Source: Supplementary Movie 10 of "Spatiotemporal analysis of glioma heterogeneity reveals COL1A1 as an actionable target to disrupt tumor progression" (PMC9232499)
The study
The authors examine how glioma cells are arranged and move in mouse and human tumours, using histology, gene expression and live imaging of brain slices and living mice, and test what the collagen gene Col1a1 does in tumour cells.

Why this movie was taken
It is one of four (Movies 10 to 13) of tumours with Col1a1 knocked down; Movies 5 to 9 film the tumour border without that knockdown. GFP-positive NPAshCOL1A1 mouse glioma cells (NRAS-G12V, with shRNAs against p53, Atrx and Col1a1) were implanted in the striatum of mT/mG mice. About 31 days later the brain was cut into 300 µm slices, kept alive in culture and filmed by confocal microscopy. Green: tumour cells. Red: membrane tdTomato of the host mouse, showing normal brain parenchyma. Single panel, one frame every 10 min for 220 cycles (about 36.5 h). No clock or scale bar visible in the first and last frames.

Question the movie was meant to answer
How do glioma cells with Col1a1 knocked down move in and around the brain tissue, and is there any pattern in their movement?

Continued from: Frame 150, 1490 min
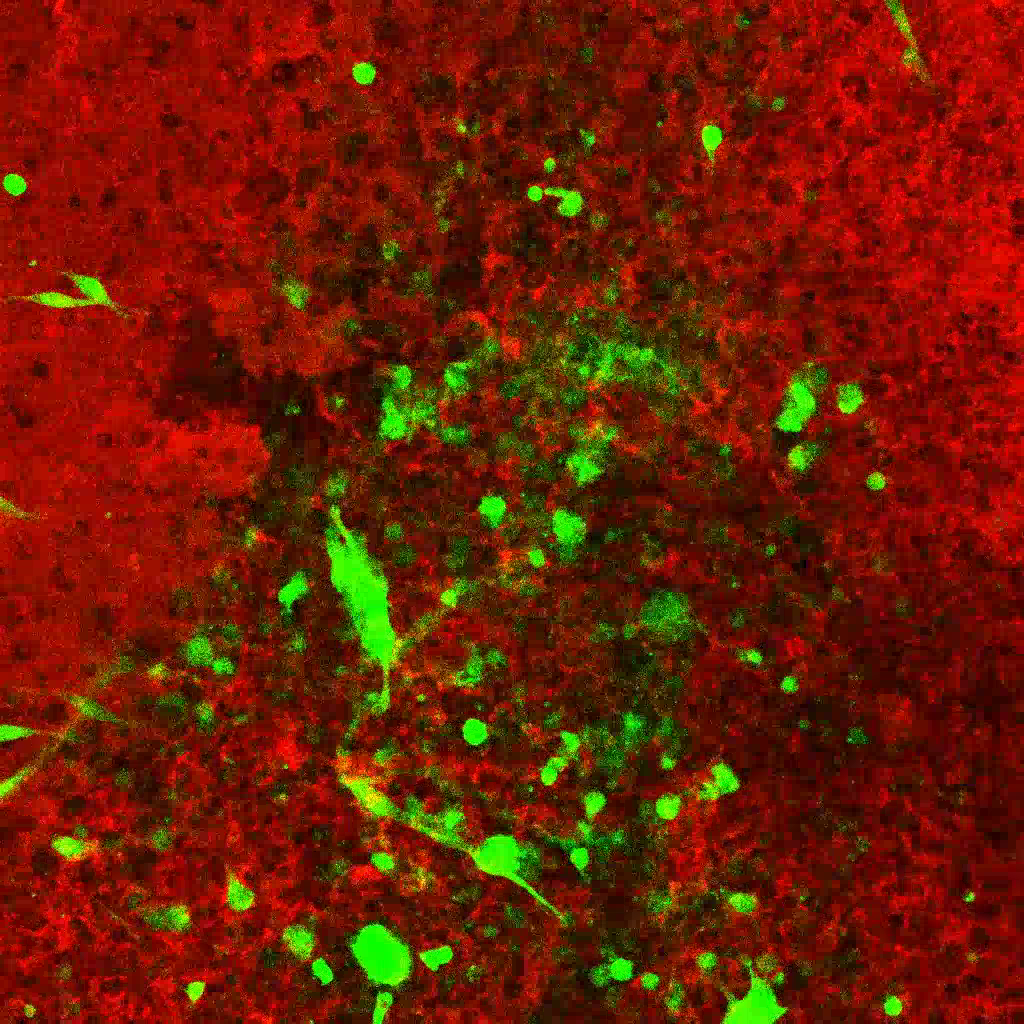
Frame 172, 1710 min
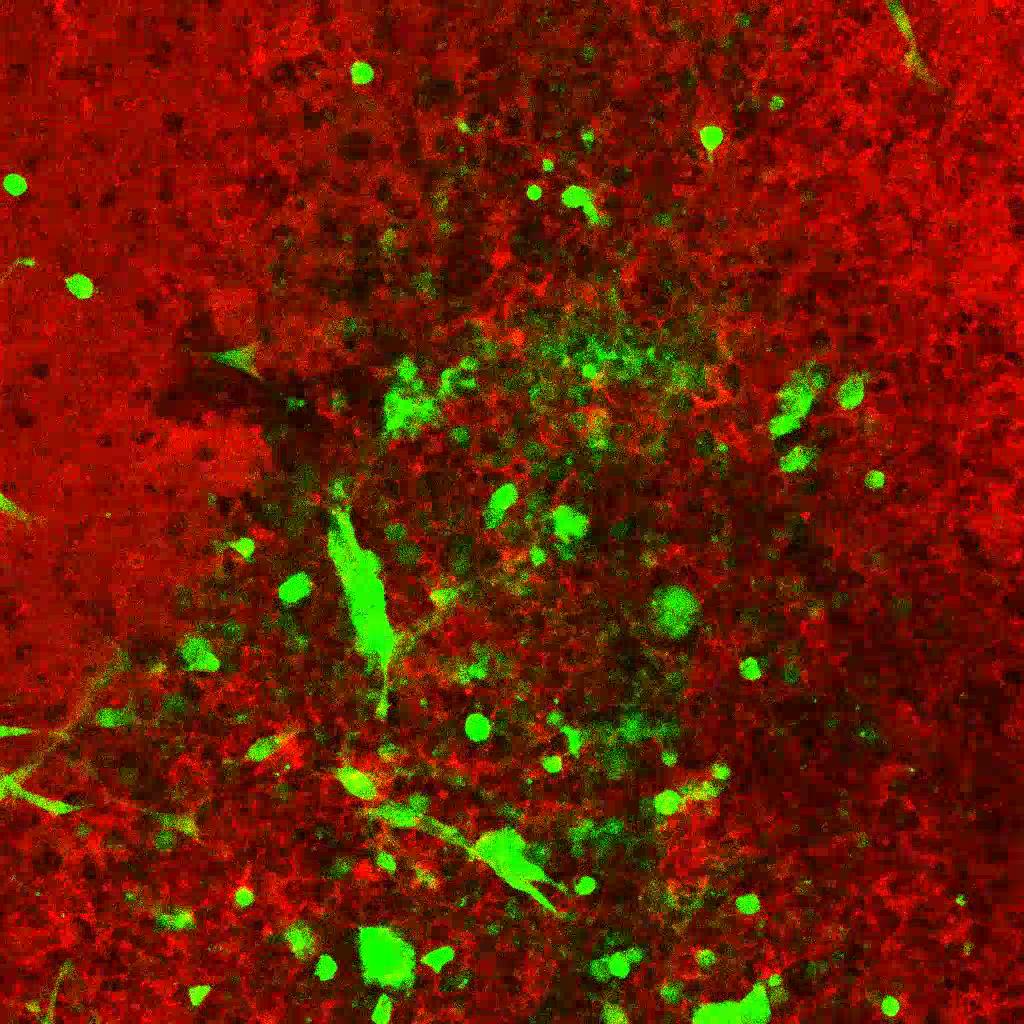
The glioma cells keep reversing after meetings, and two go back over ground they had just covered. In the left parenchyma the pair splits by 1530 min: the spindle withdraws outward while its partner advances to the gap's edge by 1600 min, turns, and is rounded near its starting place by 1710 min. My "adhesion following" was therefore too strong: that contact was brief. The faint cell that had left the gap and rounded elongates around 1570 min, broadens, then stretches again and slides back in between about 1650 and 1690 min. No neighbour visibly touches either cell as it turns, so contact inhibition need not explain every reversal, although contacts at other depths would be missed; unstable polarity or tissue resistance is a plausible alternative.

The oblique chain takes up a small cell from beside its swollen body by 1640 to 1670 min, and the body becomes broad and angular with a forked tip. Meanwhile another cell glides toward the inner end, which separates as a rounded cell. Opposite traffic on one line suggests a shared guide without fixed direction, though overlap could mimic joining. The curved file barely changes and most round cells stay put.

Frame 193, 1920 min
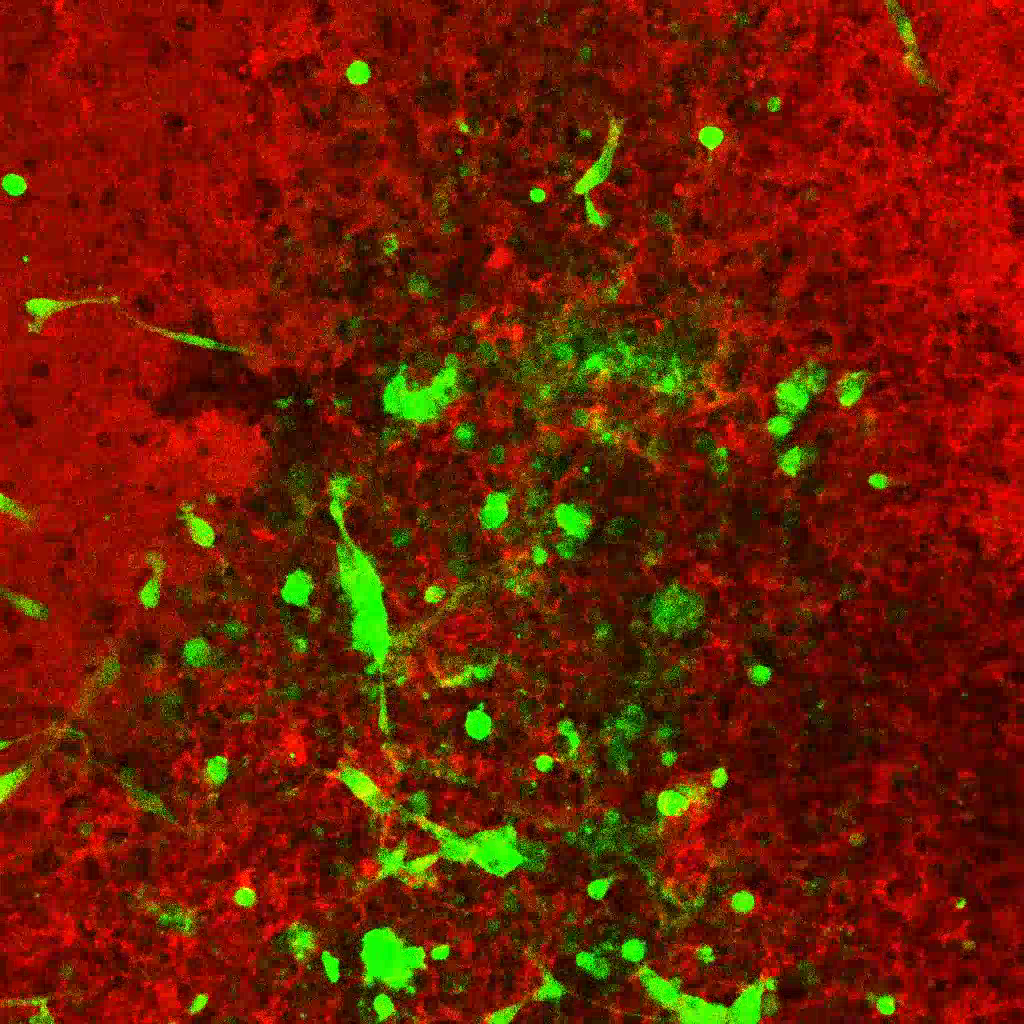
The glioma cells are switching polarity again, and cells that had paused start moving. In the left parenchyma a thin process from a neighbour farther out reaches the rounded cell around 1740 min and lies over or against it by 1780 min; the rounded cell then becomes pear-shaped and leaves outward by about 1860 min. Here contact comes before departure toward the neighbour, so adhesion or guidance along that process is probable, though overlap is possible. The cell inside the gap stretches from a broad wedge into a spindle whose long process extends out along much the same path, while its body slows after about 1820 min. By 1920 min that process meets the trailing strand of a forked cell, which could be the departed cell, its neighbour or a new arrival. Reuse of this path strengthens the case for a shared tissue guide.

The oblique chain withdraws its forked tip by 1820 min and regains the separated inner cell by 1780 min, so that break was brief. Side strands then link small cells below to it, probably shifting traction from the old tip.

Near the upper tumour, a compact lobed group sends out a spindle after 1740 min, showing that rounded shape need not mean immobility. Several small cells on the left flank drift outward, a local bias only: the curved file merely thins, and most round cells stay put.

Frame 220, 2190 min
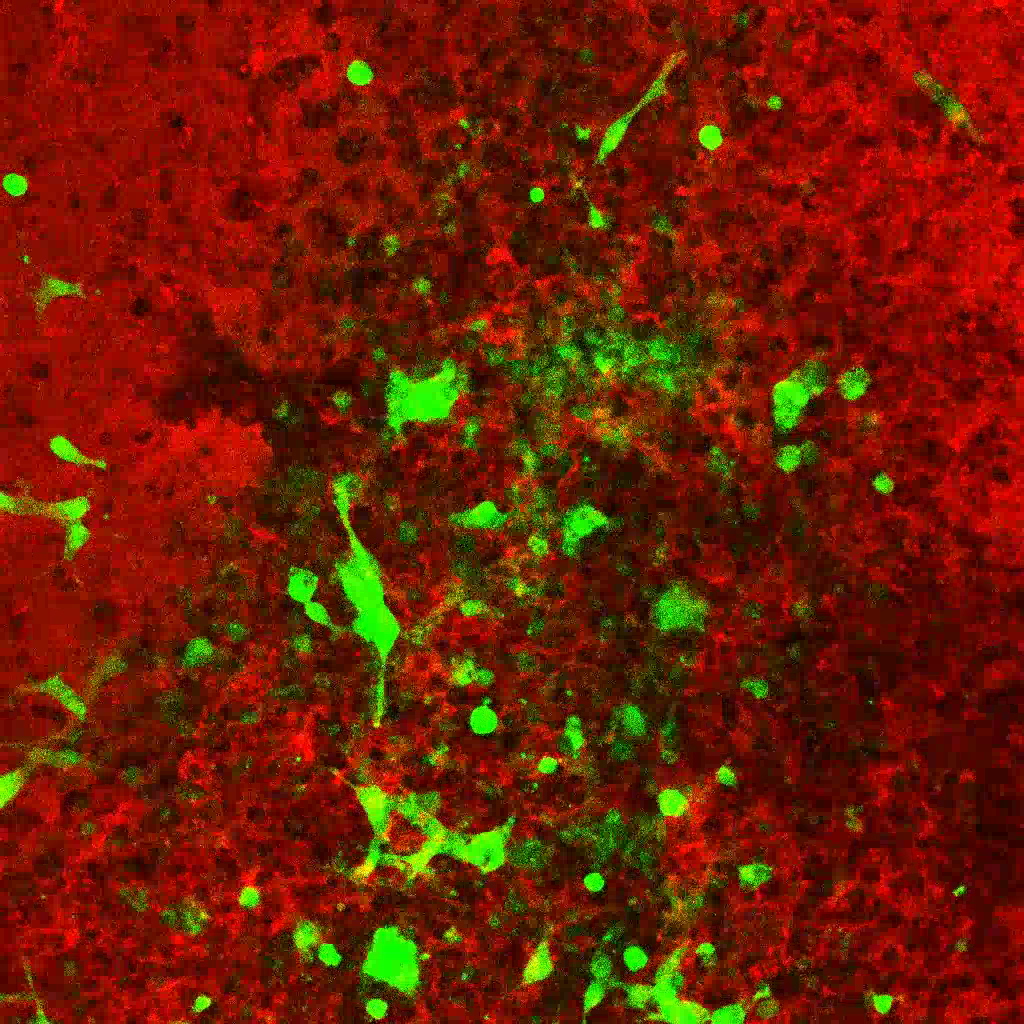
The glioma cells finish as they began: individually motile, repeatedly trading contacts, with no shared flow. The gap spindle crosses into the left parenchyma mostly between 1960 and 2010 min and arrives beside the forked cell. From about 2090 min the forked cell leaves at a steep angle to that route, consistent with contact-driven repolarisation or a second track.

The oblique chain loosens its direct link by 2060 min, then reconnects through the small cells below, closing around a patch of host tissue by 2190 min. Its contacts probably form a changeable network, although overlap could mimic the ring.

On the left flank, small cells continue outward and meet others, so that local bias persists. The upper spindle leaves its small neighbour and advances outward, while a cell near the upper border rounds its rear and comes inward after about 2100 min. The curved file holds its ends. Some rounded cells deep in the tumour become angular, but most stay put.

Motility clearly survives Col1a1 knockdown. Whether collagen loss explains the lack of coordination needs control movies matched for cell density, because related NPA glioma cells grown sparsely in culture also fail to form streams [PMC11095212].

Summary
These glioma cells invade individually: a cell extends a process, probably anchors it, and pulls its body forward in bursts, then often pauses, rounds up or reverses. At 0 min they are loosely interspersed with host tissue, as spindles, branched cells and many round cells. By 580 min the curved file reaches into the denser parenchyma beside the gap. Its arm is then lost in two ways: cells split off and continue outward (about 510 to 640 min), and the rest pulls back, mostly between 680 and 830 min. By 1070 min the file is a compact wedge creeping inward; it stalls after about 1290 min and ends with a thick middle and a thin process at each end, as if pulling both ways. The oblique chain keeps breaking and rejoining: it is compact at 1070 min, broad with a forked tip at 1710 min, and a network around host tissue at 2190 min. In the left parenchyma cells move in and out of the gap, meeting and separating. Most round cells hardly move, though some later elongate and leave. Leading processes and contraction are inferred from shape, since neither adhesions nor actomyosin is labelled.

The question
Partly answered. Cells with Col1a1 knocked down remain motile and enter host parenchyma, but mostly singly, with pauses, reversals and short-lived contacts. I saw no tumour-wide stream or swirl. Tracked movers share no heading over the whole movie, although they weakly favour one axis, travelled both ways; repeated tracks of a few chain cells may inflate that. The exception is about 1680 to 1920 min, when 12 of 16 movers drift toward the left flank, which may be chance among nine periods. Otherwise pattern is local: cells reuse the oblique chain's line and the path through the gap.

In two border movies without the knockdown (Movies 5 and 7) the tumour is dense, with a sharp edge, and cells near it lie in parallel bands. Single cells also leave the tumour in Movie 7, so solitary invasion is not special to the knockdown. This field is far sparser, and sparsely grown NPA glioma cells form no streams even in culture, while collagenase takes existing streams apart [PMC11095212]. Collagen loss and low density are therefore both possible causes of the disorder here.

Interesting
1. Cells reuse lines in both directions, along the oblique chain (about 620 to 1710 min) and through the gap (1460 to 2010 min). A vessel, fibre tract or trail left by earlier cells could guide them without setting direction. In Movies 7 and 11 cells lie along vessel-like host structures, but no clear vessel shows along these two lines. Another glioma line in mouse brain slices preferred vessels to white matter [PMC6818150]. Moderately sure; test by labelling vessels, myelin and laminin, then imaging in three dimensions.

2. Some cells reverse after meeting another (950 to 1070 min), others with no visible neighbour (1600 to 1710 min), and one leaves toward a neighbour whose process had reached it (1740 to 1860 min). Contact inhibition, attraction and unstable polarity may all operate. Low to moderate confidence, because depth can hide contacts; test with mosaic colours, a Rac or Rho activity reporter and N-cadherin blockade.

3. Round cells are a mixed population: many stay put for 36 h, while others elongate and travel (about 680, 1740 and 1850 min), and one spindle rounds up within ten minutes (350 to 360 min). Rounding may be a reversible pause in some and injury or arrest in others. Confident about the switching, unsure of the cause; test with viability and cell-cycle reporters, and by comparing depths below the cut surface.

